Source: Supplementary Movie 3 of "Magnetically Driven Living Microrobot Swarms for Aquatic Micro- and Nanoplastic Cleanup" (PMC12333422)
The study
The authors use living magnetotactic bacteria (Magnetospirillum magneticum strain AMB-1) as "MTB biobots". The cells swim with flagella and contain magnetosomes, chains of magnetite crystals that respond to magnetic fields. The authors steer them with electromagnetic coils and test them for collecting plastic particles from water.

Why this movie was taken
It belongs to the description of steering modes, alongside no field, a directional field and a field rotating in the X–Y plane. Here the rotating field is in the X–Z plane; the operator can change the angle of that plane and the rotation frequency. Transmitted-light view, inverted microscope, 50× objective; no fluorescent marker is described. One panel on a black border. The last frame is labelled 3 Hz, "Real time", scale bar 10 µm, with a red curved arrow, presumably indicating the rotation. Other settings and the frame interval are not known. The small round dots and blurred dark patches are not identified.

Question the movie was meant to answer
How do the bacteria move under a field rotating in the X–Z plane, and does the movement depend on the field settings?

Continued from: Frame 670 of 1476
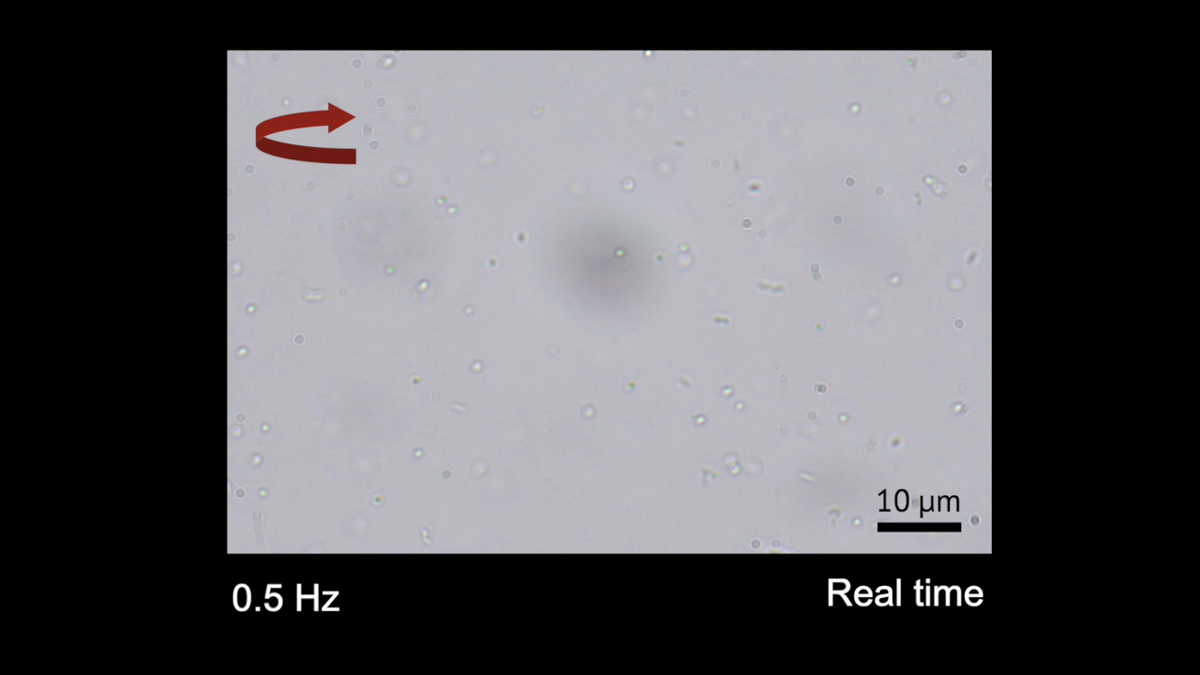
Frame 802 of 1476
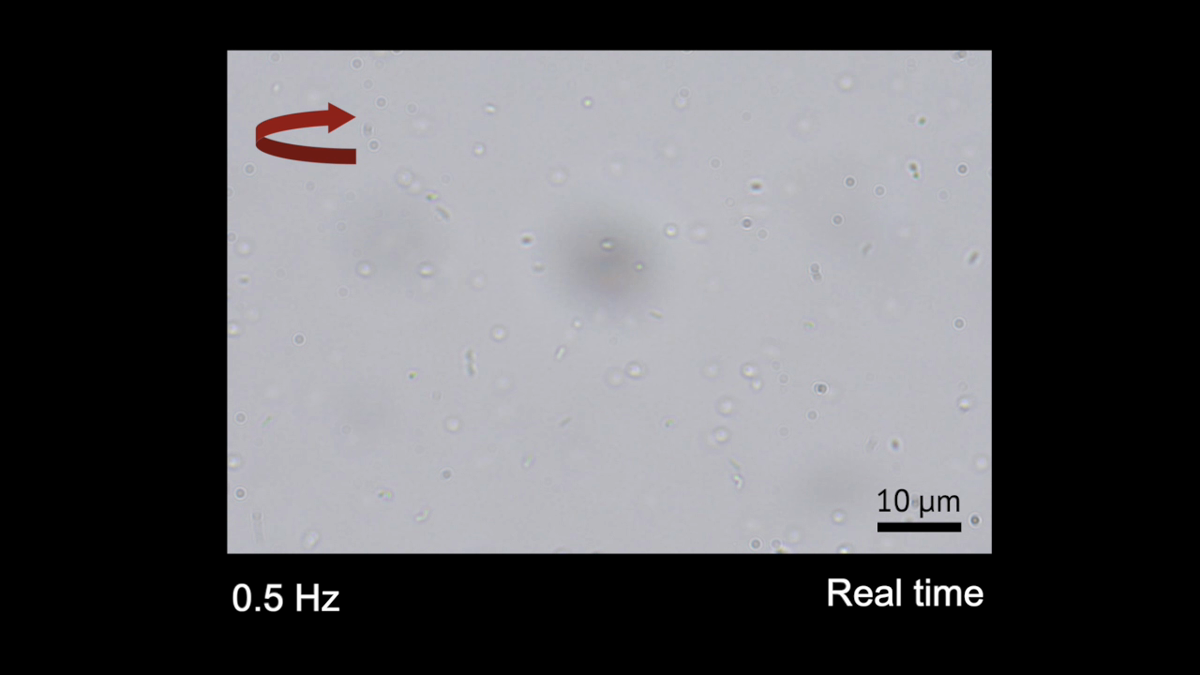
The bacteria tumble fully in this fourth setting too, lying flat as rods along the arrow's axis, standing end-on and lying flat again, one turn about every 46 frames. Followed cells swing along that axis with a radius of about 4.7 µm, all in phase, while the population passes through focus together. Torque on the magnetosome chains is thus steering flagellar thrust round vertical loops, here as in the other planes. Apparently attached cells alternate between spot and short rod in place.

This plane shares its axis with the second setting but has the opposite sense of rotation, so rolling should now run the other way. Neither setting shows a clear net advance, so any rolling is slower than the scatter of about 1 µm/s.

Some cells ignore the field. A wavy one swims about 10 µm crosswise, along its own long axis, at about 14 µm/s, and at least two shorter rods do likewise. They are probably weakly magnetic. They do not swing sideways as they go, so an oscillating flow cannot explain the loops of the others.

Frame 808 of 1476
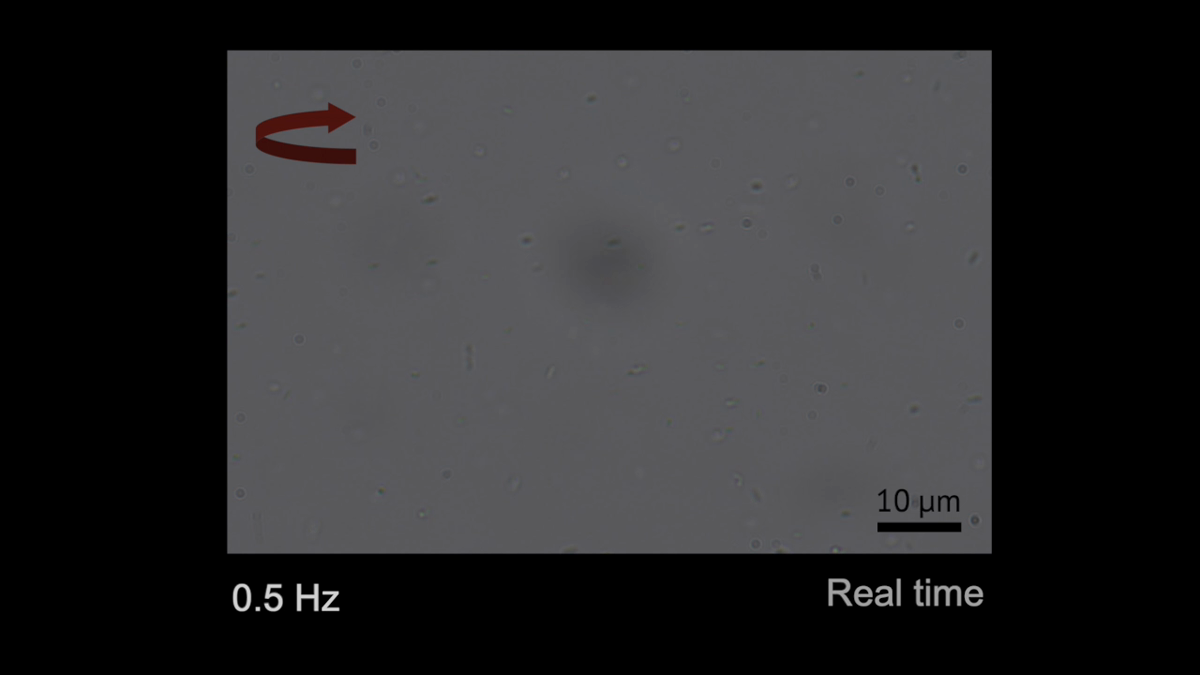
The mobile bacteria pass from upright toward flat under this fourth setting, and the same cells can be followed from view to view. Large, blurred spots first sharpen into compact, bright-centred ones with almost no sideways movement, so the cells approach focus while near upright. They then lengthen into short rods along the arrow's axis and shift together by about 1 µm, roughly along that axis.

That order, vertical travel and then horizontal travel as the heading swings down, is one quarter of the swimming loop seen in the preceding turns: torque on the magnetosome chains redirects flagellar thrust from Z into the image plane. The clip fades out before the cells swing back, so this pass alone could not exclude rolling.

The wavy cell that had been swimming crosswise now stays almost where it is, without tipping; it has paused, or is about to reverse. Frequency is still untested, at 0.5 Hz.

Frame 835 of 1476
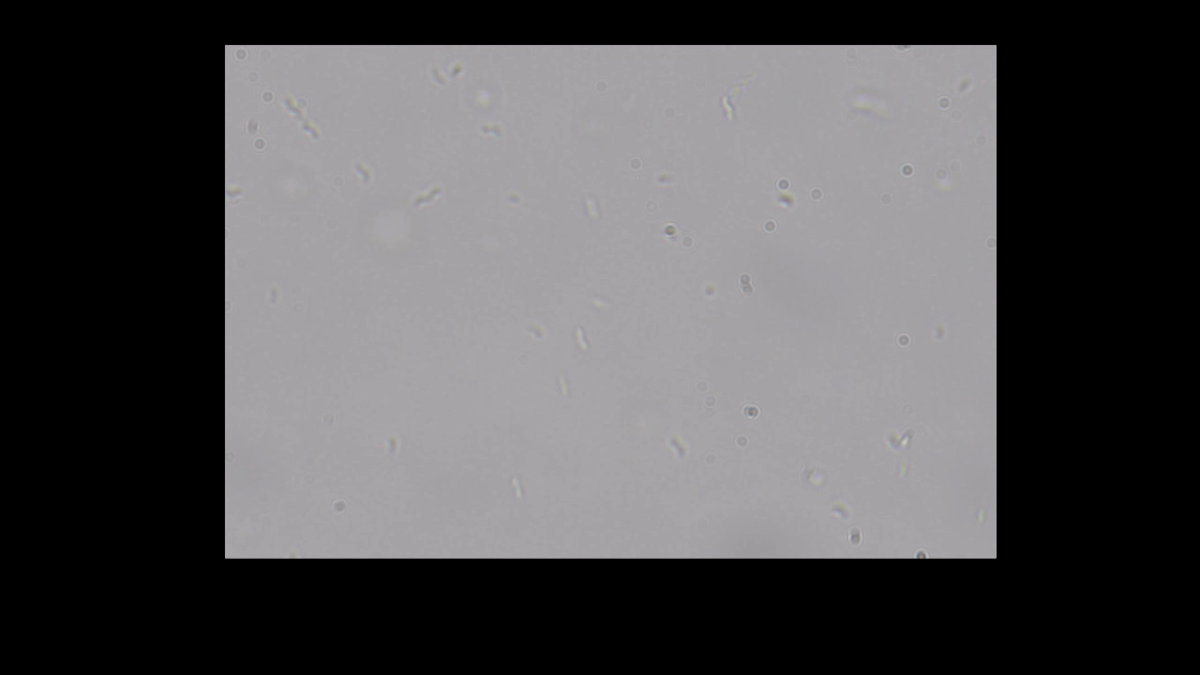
The movie has moved to a new recording of the bacterial suspension, so no cell can be followed from the last note. The ringed bodies form the same constellation as before, enlarged by about a tenth and shifted, because they are dirt in the optics. The cells attached to the glass, however, are all different and the large dark patches are gone, so a different area is in view. The scale bar has not changed with the magnification, so sizes are good only to about 10%.

Here the bacteria are sparse and many lie nearly flat, making the wavy, helical body of AMB-1 easier to see. Several well-separated rods point close to one steep axis, suggesting that a field acts on their magnetosome chains. Others are clearly oblique or crosswise, so order is looser than in the opening view. These could be weakly magnetic, attached or lagging cells, or the field could be weak or off. Two wavy cells lie end to end; they may be newly divided daughters, or cells held pole to pole by magnetic attraction.

With no field label yet, neither frequency nor plane can be inferred, and motion is untested.

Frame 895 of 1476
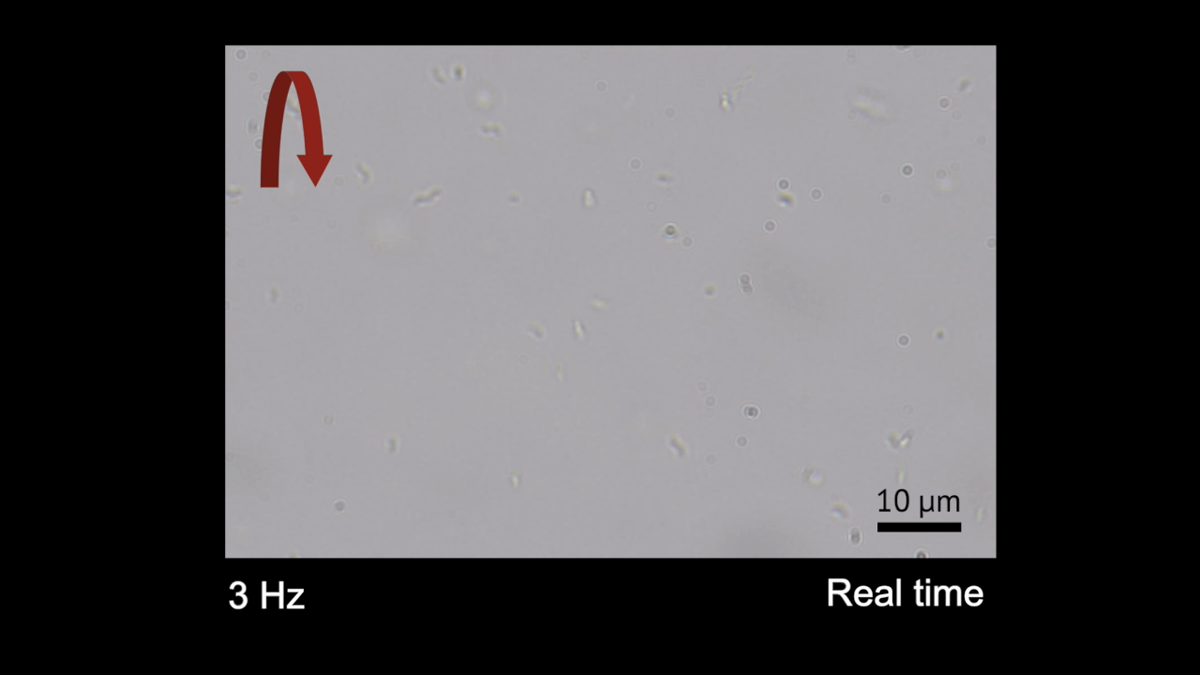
The mobile bacteria begin tipping under a field now labelled 3 Hz, six times faster than before. Several rods already lay along the arrow's axis; within the first few frames, at least three shift together by about 1 µm along it, away from the arrowhead. Others shorten, and a short rod that barely moves becomes a dot, as expected if torque on the magnetosome chains is lifting them toward Z. This makes a weak or absent field, which I had left open, unlikely.

The image then stays frozen while the labels and diagrams are shown, so the cells' stillness there is not loss of step.

At the 15 µm/s found in the earlier recording, 3 Hz turning would confine flagellar swimming to loops of less than 1 µm radius, so the small shift fits either swimming or rolling. One rod shifts slightly the opposite way, perhaps a cell swimming toward the other magnetic pole. The oblique end-to-end pair and other oblique cells stay put, probably attached, so the sample is not drifting. Repeated tumbling and keeping pace at 3 Hz remain untested.

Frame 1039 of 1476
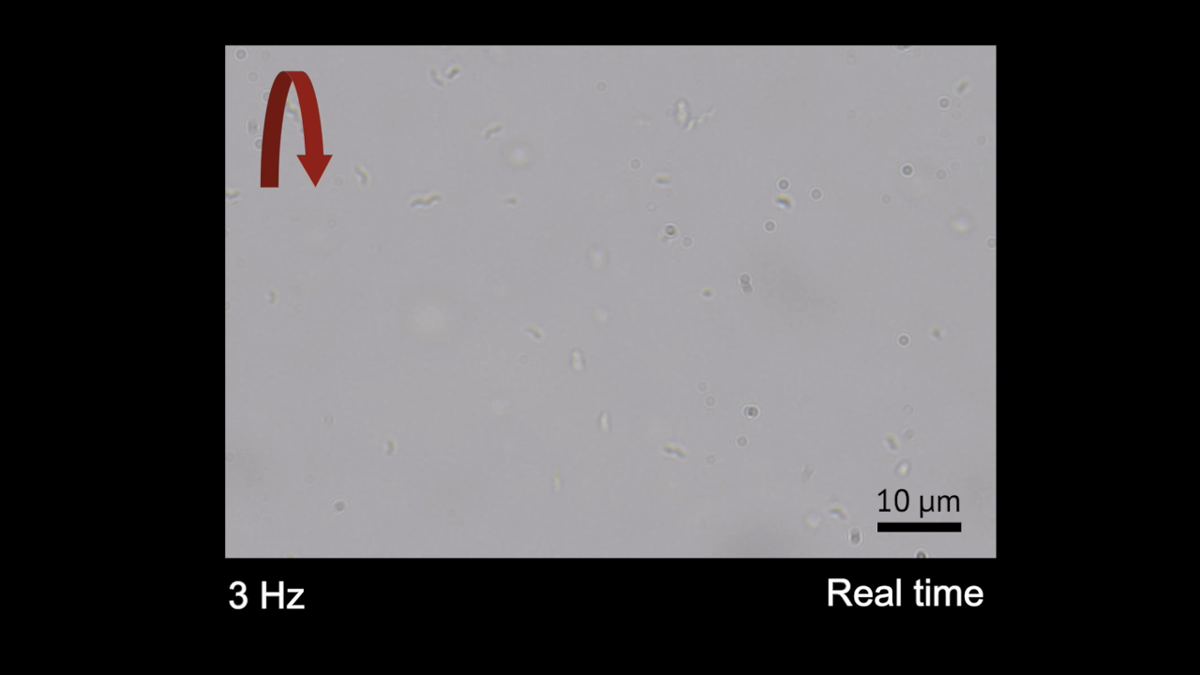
The mobile bacteria keep tumbling at 3 Hz and also make net progress. Neighbouring rods shrink to dots, lengthen along the arrow's axis and become dots again, largely together. The best-followed cell jumps to and fro along that axis by about 1.4 µm either way once every 7.6 frames. Turns took about 46 frames at 0.5 Hz, so this is six times faster, exactly the rise in field frequency. Magnetic torque on this cell's magnetosome chain therefore still beats viscous drag, and its loops have shrunk, as expected when thrust is redirected faster.

Nearly every free cell also advances toward the arrowhead, by 2-8 µm over about 6 s, while attached cells stay put. A strongly defocused one moves about 10 µm. Rolling could supply this, but most cells also veer to the same side and a cell far from focus travels furthest, so weak flow is equally possible. One cell veers the opposite way.

The end-to-end pair, which I called stationary, holds its place but pivots, and another crosswise cell swings toward the arrow's axis and back. They are probably tethered, turned by the field or their own flagella.

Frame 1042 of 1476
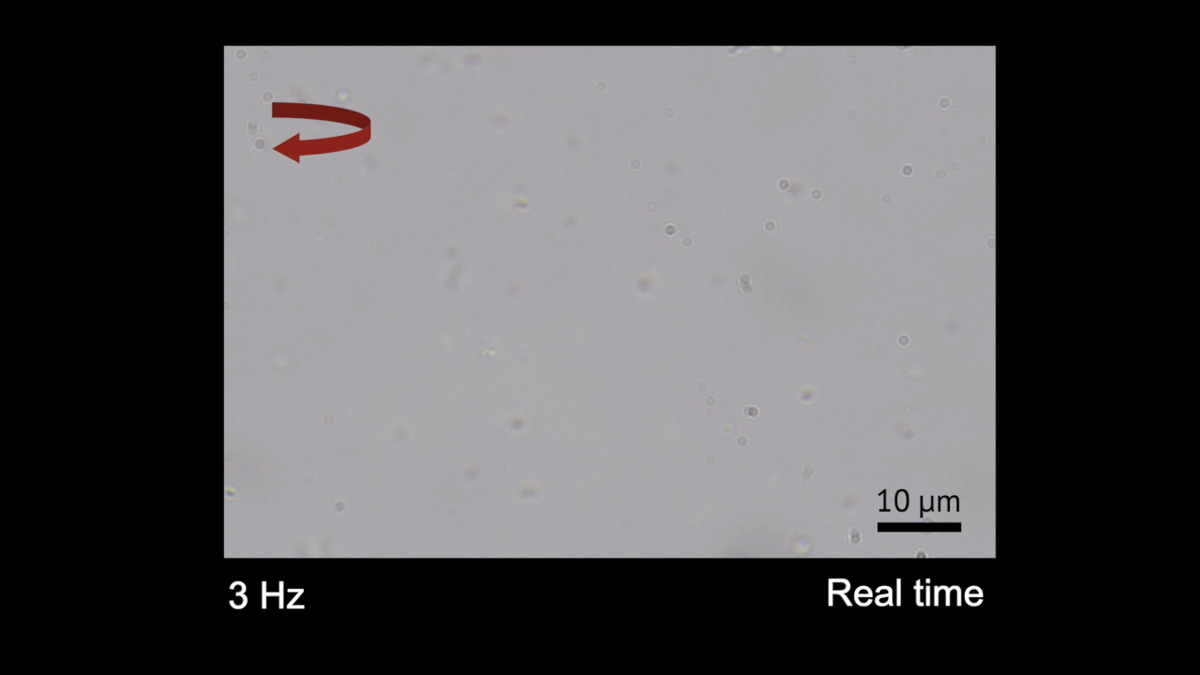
The bacteria are now under a 3 Hz field whose rotation plane has been turned by about a quarter turn, and nearly every cell looks blurred. The cells attached to the glass are blurred as well, and mostly dark where the defocused cells before were pale. The focal plane has therefore changed between clips; the population has not swum out of it together. A few short cells lie along the new arrow's axis, as torque on the magnetosome chains would predict, but at least one elongated cell lies steeply across it, so this view supports the new plane only weakly.

The rearrangement is complete within two frames and comes with a change of focus, so it is a cut and gives no response speed. Many attached cells reappear in the same arrangement, shifted together by about 1 µm, so the area is the same. The long wavy cells and end-to-end pair I called tethered are gone, so any attachment was temporary. Tumbling and net travel here remain untested.

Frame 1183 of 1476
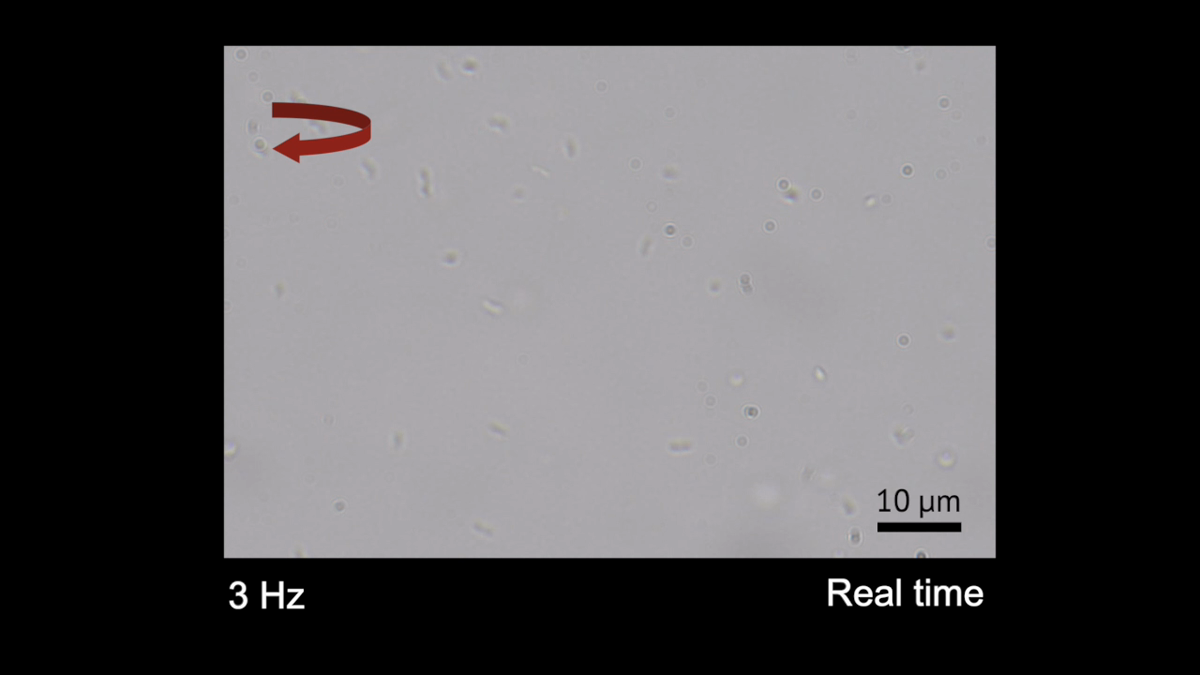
The mobile bacteria keep tumbling in this rotated plane at 3 Hz. One cell alternates between rods along the arrow's axis and dots in nearly the same place, and the clearest followers swing about 1 µm either way along that axis once every 7.6 frames, as at the previous setting. Torque on the magnetosome chains therefore still turns these cells once per field cycle. Three swing in phase and one nearly opposite, so cells of both swimming directions are probably present.

Net travel is weak and does not follow the arrow. Most cells end within about 2 µm along its axis, while several move 3-8 µm across it, all to the same side. Attached cells stay put, so this is flow or sideways drift rather than rolling toward the arrowhead.

Two long, wavy cells escape the pattern. One swims about 30 µm along its own steep axis at about 10 µm/s and leaves focus. Another pivots beside an attached cell, then breaks away and moves off about 10 µm in the same direction. Both lie across the arrow, so they are probably weakly magnetic or too long to keep step.

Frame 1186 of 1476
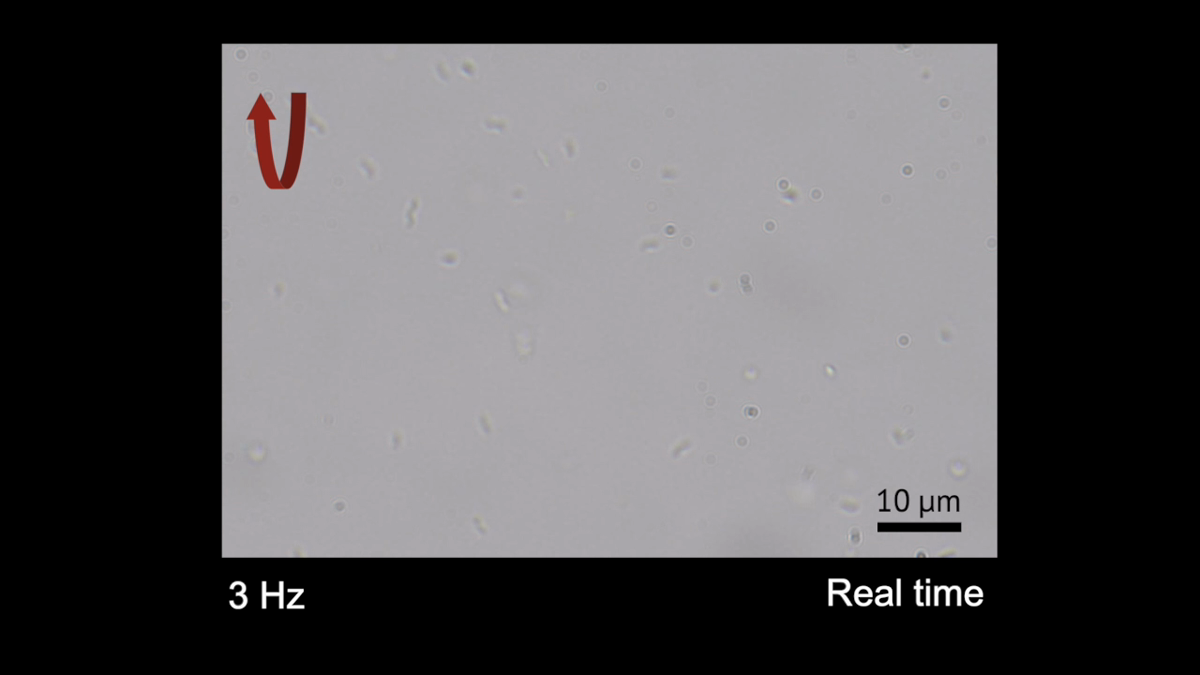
Several bacteria turn toward a newly rotated 3 Hz field plane. Unlike at earlier switches, many of the same cells can be matched across it. At least four rods that lay at shallow angles now lie much more steeply, closer to the new arrow's axis, with centres displaced by only about 1–2 µm. This is the most direct evidence here that changing the plane redirects individual magnetosome chains rather than bringing in different cells.

The response is uneven: one steep cell becomes nearly flat across the new axis, while several compact or oblique cells barely change. They could be at another phase, lagging, weakly magnetic or attached.

The steep wavy cell apparently advances about 4 µm, mainly along its own axis and opposite to the arrowhead, still fitting independent swimming. The change comes at the switch, with almost no further movement afterward, so a brief cut remains likely and no response speed can be measured. The ringed bodies stay fixed. Tumbling and net travel in this plane are untested.

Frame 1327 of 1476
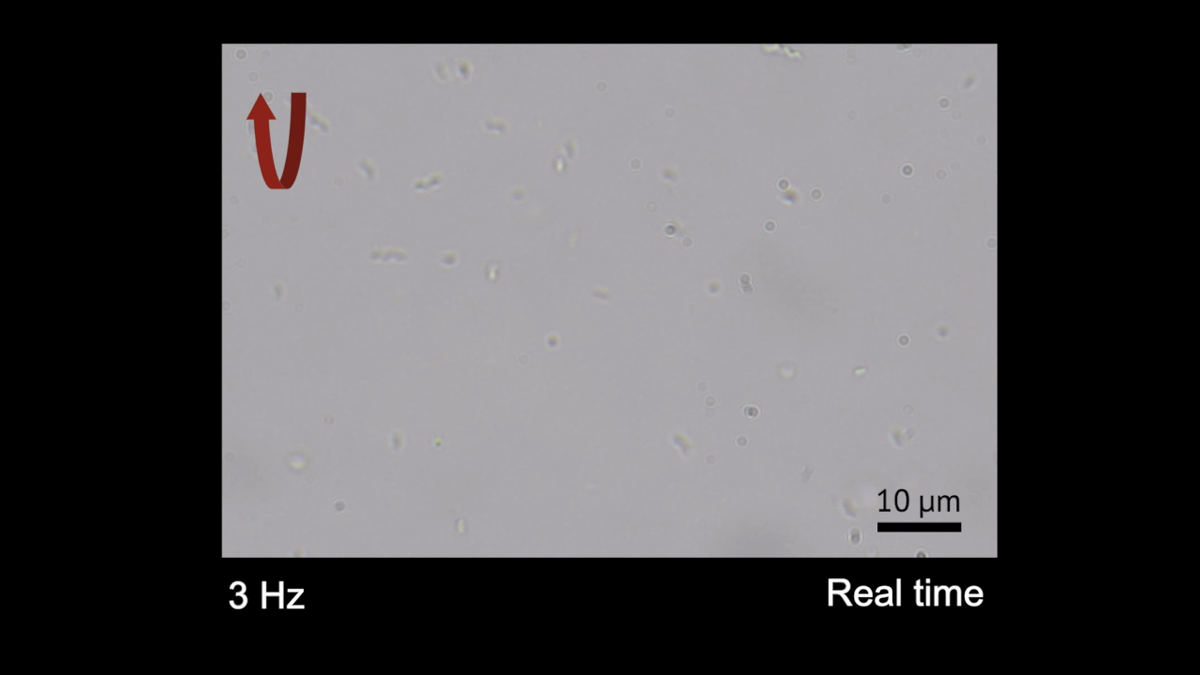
The bacteria keep tumbling in this third 3 Hz plane, but with little net travel. One mobile cell goes from rod to bright spot and back to short rods mostly along the arrow's axis, ending within about 3 µm of where it began. This fits tight swimming loops; the arrowhead-directed advance of the first 3 Hz setting is not repeated. The cell that had seemed to lie flat across the new axis turns steep, so it was probably out of phase or lagging.

Long cells follow least well. A segmented one, perhaps dividing or a chain, comes into focus steep, then swings crosswise and swims about 11 µm across the arrow's axis. The wavy cell also swings toward crosswise and returns about 4 µm toward the arrowhead, so its earlier course has reversed. Rotational drag rises steeply with length, so long cells probably lose step first at 3 Hz, unless they are weakly magnetic. Another rod pivots within the image plane without leaving its place, suggesting tethering. The ringed bodies stay fixed.

